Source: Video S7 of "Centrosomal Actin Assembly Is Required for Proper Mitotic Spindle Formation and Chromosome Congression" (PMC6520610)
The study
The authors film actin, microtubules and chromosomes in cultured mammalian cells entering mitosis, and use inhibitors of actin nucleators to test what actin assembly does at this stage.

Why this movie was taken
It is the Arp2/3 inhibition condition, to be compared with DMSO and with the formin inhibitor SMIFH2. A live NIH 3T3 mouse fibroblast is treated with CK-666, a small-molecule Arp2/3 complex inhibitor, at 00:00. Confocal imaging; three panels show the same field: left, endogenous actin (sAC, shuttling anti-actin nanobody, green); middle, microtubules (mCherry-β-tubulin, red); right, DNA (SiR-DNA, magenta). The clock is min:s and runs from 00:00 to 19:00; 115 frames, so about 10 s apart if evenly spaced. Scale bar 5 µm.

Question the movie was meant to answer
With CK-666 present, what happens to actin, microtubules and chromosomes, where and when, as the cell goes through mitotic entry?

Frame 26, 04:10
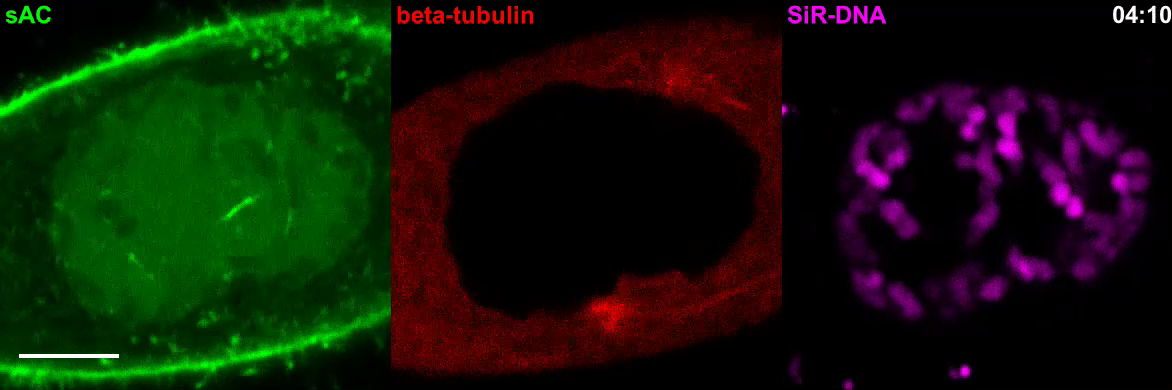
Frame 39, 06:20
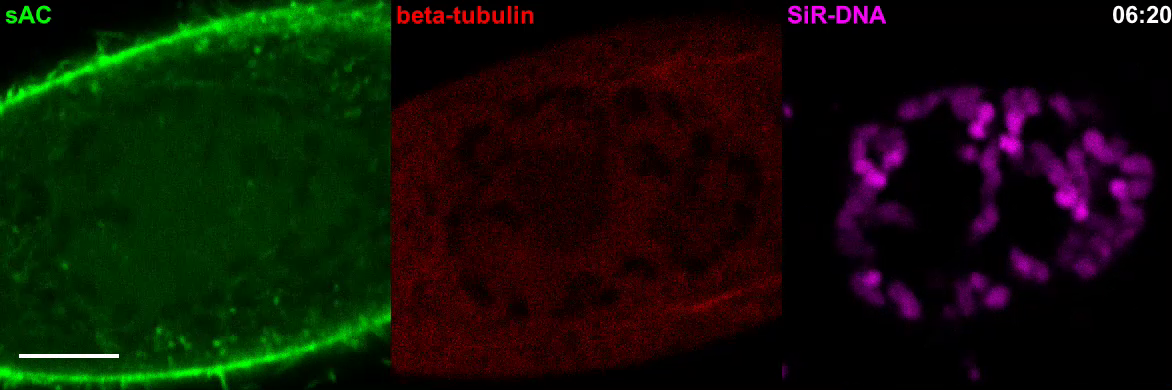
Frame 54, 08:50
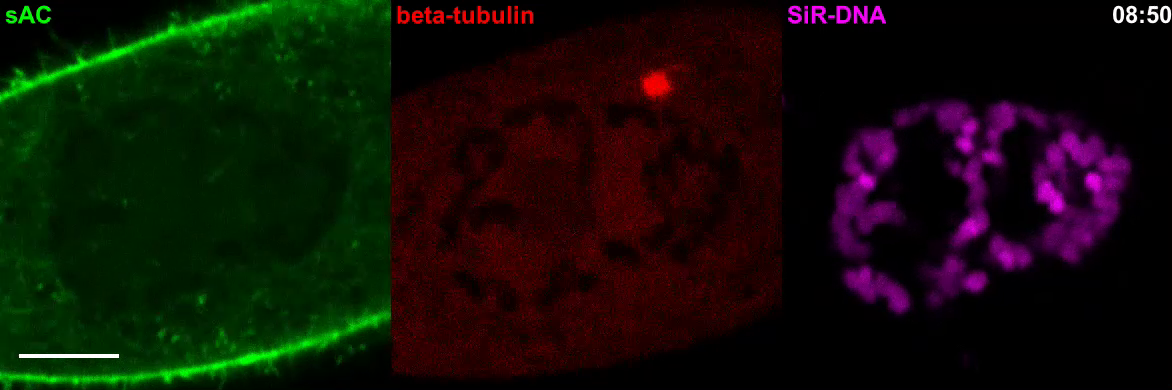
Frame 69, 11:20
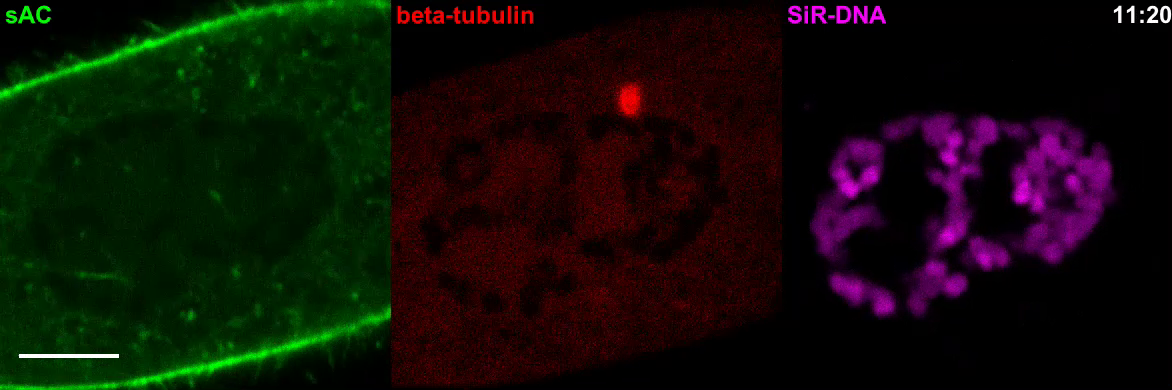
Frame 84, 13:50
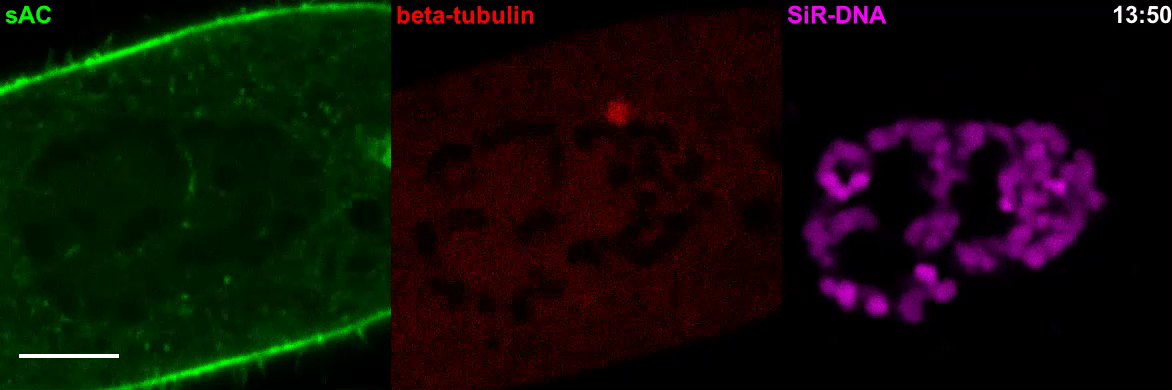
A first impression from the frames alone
Centrosomes lose their visible microtubule arrays at envelope breakdown and become smooth, round tubulin foci. Seen: in prophase both centrosomes are star-like with short radiating fibres (about 02:10 to 04:20), and linear microtubules run beside the nucleus until about 07:00. From 07:30 the centrosome is a bright, smooth disc a little over 1 µm wide with no fibres, and the cytoplasm has no clear microtubules. The cell therefore loses an aster it already had, rather than only failing to build a new one. Known: the interphase array is normally dismantled near breakdown, but mitotic asters normally grow in its place. Inference: tubulin may concentrate in pericentriolar material without making long polymer, or microtubules may be too short to resolve. Loss of centrosomal actin under CK-666, free tubulin diluted into the nuclear space, or light damage could each cause this.

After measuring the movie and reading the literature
Centrosome microtubule stars replaced by smooth tubulin spots
In one mouse cell treated with an actin-branching inhibitor, both centrosomes carry small, sparse microtubule stars before the nuclear envelope breaks down but only smooth round tubulin spots without resolvable fibres afterwards, when comparison cells grow much larger stars.

The before and after states described by the first reader are both present, at 2 of 2 centrosomes in one cell. The changeover was not seen at either, and its cause is untested.

Before envelope breakdown both centrosomes are irregular stars with short fibres. Tubulin enters the nucleus from about 05:00 and evens out near 07:20. From 07:10 a compact spot appears, briefly with one fibre; from about 08:00 to 19:00 spots are smooth, 1.0-1.3 um across, without resolvable fibres. The shape change is the strongest evidence. The radial signal at 1.5 um separates weakly, with overlapping ranges (1.07-1.48 before, 0.98-1.15 after). Spot tubulin rises relative to cytoplasm, but in absolute display units is unchanged or lower.

Two limits matter. This cell's microtubules are already sparse at 00:00 compared with the SMIFH2 cell. And no centrosome is clearly in plane from about 05:50 to 07:00. Normal removal of the prophase array followed by failed regrowth fits as well as a special loss step, and is simpler.

Fibreless spots after breakdown occur in 2 of 2 CK-666 cells and 0 of 2 comparison cells. The second CK-666 film starts too late to test the earlier stage. In DMSO an aster grows within minutes of breakdown; in SMIFH2 prophase asters persist and enlarge to 3-7 times cytoplasmic signal at 1.5 um. The SMIFH2 background also falls strongly, so dilution alone is not enough, and that cell was filmed at a similar rate with the same labels, which argues against light damage, although laser power is unknown.

The source paper already reports the main point. Figure 3B appears to show this cell with its round spot; Figure 3D and the text describe absent centrosomal assembly with chromatin nucleation preserved. Only the earlier small stars are unmentioned. 

The paper attributes the failure to lost Arp2/3 actin, with CK-689, SMIFH2 and Arpin results on actin or chromosomes, but no microtubule images for CK-689 or Arpin. ArpC2-knockout fibroblasts make metaphase spindles, HeLa cells in CK-666 keep most metaphase centrosomal tubulin, and CK-869 reportedly acts on microtubules directly. Another drug effect is at least as likely as a specific actin requirement. CK-666 on ArpC2-null cells, filmed from prophase in z-stacks with EB3 and a pericentriolar marker, would decide.

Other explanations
1. Focus. For: centrosomes drift through the plane, and the transition is hidden. Against: each is followed over many frames without fibres; chromosomes do not congress; second CK-666 cell agrees. About 0.05 for the whole effect. 2. Light damage. For: 10 s imaging with SiR-DNA; light-dependent mitotic defects reported (abstracts only). Against: 1 SMIFH2 cell with the same three labels, filmed every 11 s for 17 min, builds large asters; laser power unknown and not testable. About 0.1. 3. Dilution of free tubulin. For: cytoplasm drops about one third (68 to 45). Against: SMIFH2 background drops from 44-48 to 28 while asters grow (signal at 1.5 um 1.7-2.2 to 3.0-7.0). Not sufficient alone; about 0.03. 4. CK-666 acting on microtubules by another route. For: this cell's network is already sparse at 00:00 (cytoplasmic ridge asymmetry 1.30-1.33 at frame 1, versus 1.73-1.89 in the SMIFH2 cell); genetic loss is milder; CK-869, the paper's second inhibitor, is reported to suppress microtubule assembly (Yamagishi 2018, as cited in a check, not opened). Against: no direct report for CK-666 found; small stars survive over 4 min in drug. 5. Unusual or unhealthy cell, or higher diffuse tubulin expression. For: one cell only, fluorescence largely diffuse from the first frame. Against: Video S9. Not excluded.

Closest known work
Nearest: PMC6520610 (opened, the source) reports the fibreless centrosomes and failed centrosomal microtubule assembly. Left as new: only the sequence, small stars before breakdown and spots after, in 1 cell. PMC6545563 (opened, passages): CK-666 in HeLa leaves centrosomal tubulin at 0.80 of control in metaphase and 0.49 in STLC-arrested prometaphase; same direction, but not loss. PMC9907832 (opened, mitosis section): ArpC2-knockout mouse fibroblasts have metaphase spindles with normal tubulin intensity in the chromatin region, and later segregation faults; differs from near-total loss. PMC4640066 (opened, passages): gatastatin leaves the interphase network largely unchanged but blocks centrosome-induced asters in egg extract and metaphase spindle assembly in HeLa; similar phase selectivity, different target. PMC11316031 (opened, passages): CK-666 and CK-869 differ between Arp2/3 isoforms; cites direct microtubule suppression by CK-869. PMC10042869 (opened, passages): CK-666 alters OFD1 at centriolar satellites; OFD1 loss in RPE1/TAg cells leaves spindle assembly without detectable defect. PMC10509460, PMC10620154 (search abstracts only): light-dependent mitotic damage.

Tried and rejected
Ray-to-ray variation around the centrosome: rejected, the ring crossed dark nucleus in prophase. Ridge asymmetry inside the aster zone: rejected, dense saturated SMIFH2 asters score low (1.1-1.5) although fibres are obvious. 'Spot tubulin increases': rejected, true only relative to a falling background. Splice at 43-44: rejected by unbroken DNA and actin correlations. Dilution as sole cause: rejected by the SMIFH2 cell. Spot-to-background ratios are not compared with Video S9, whose display levels differ (saturation 35-55% within 1 um in its first frame).

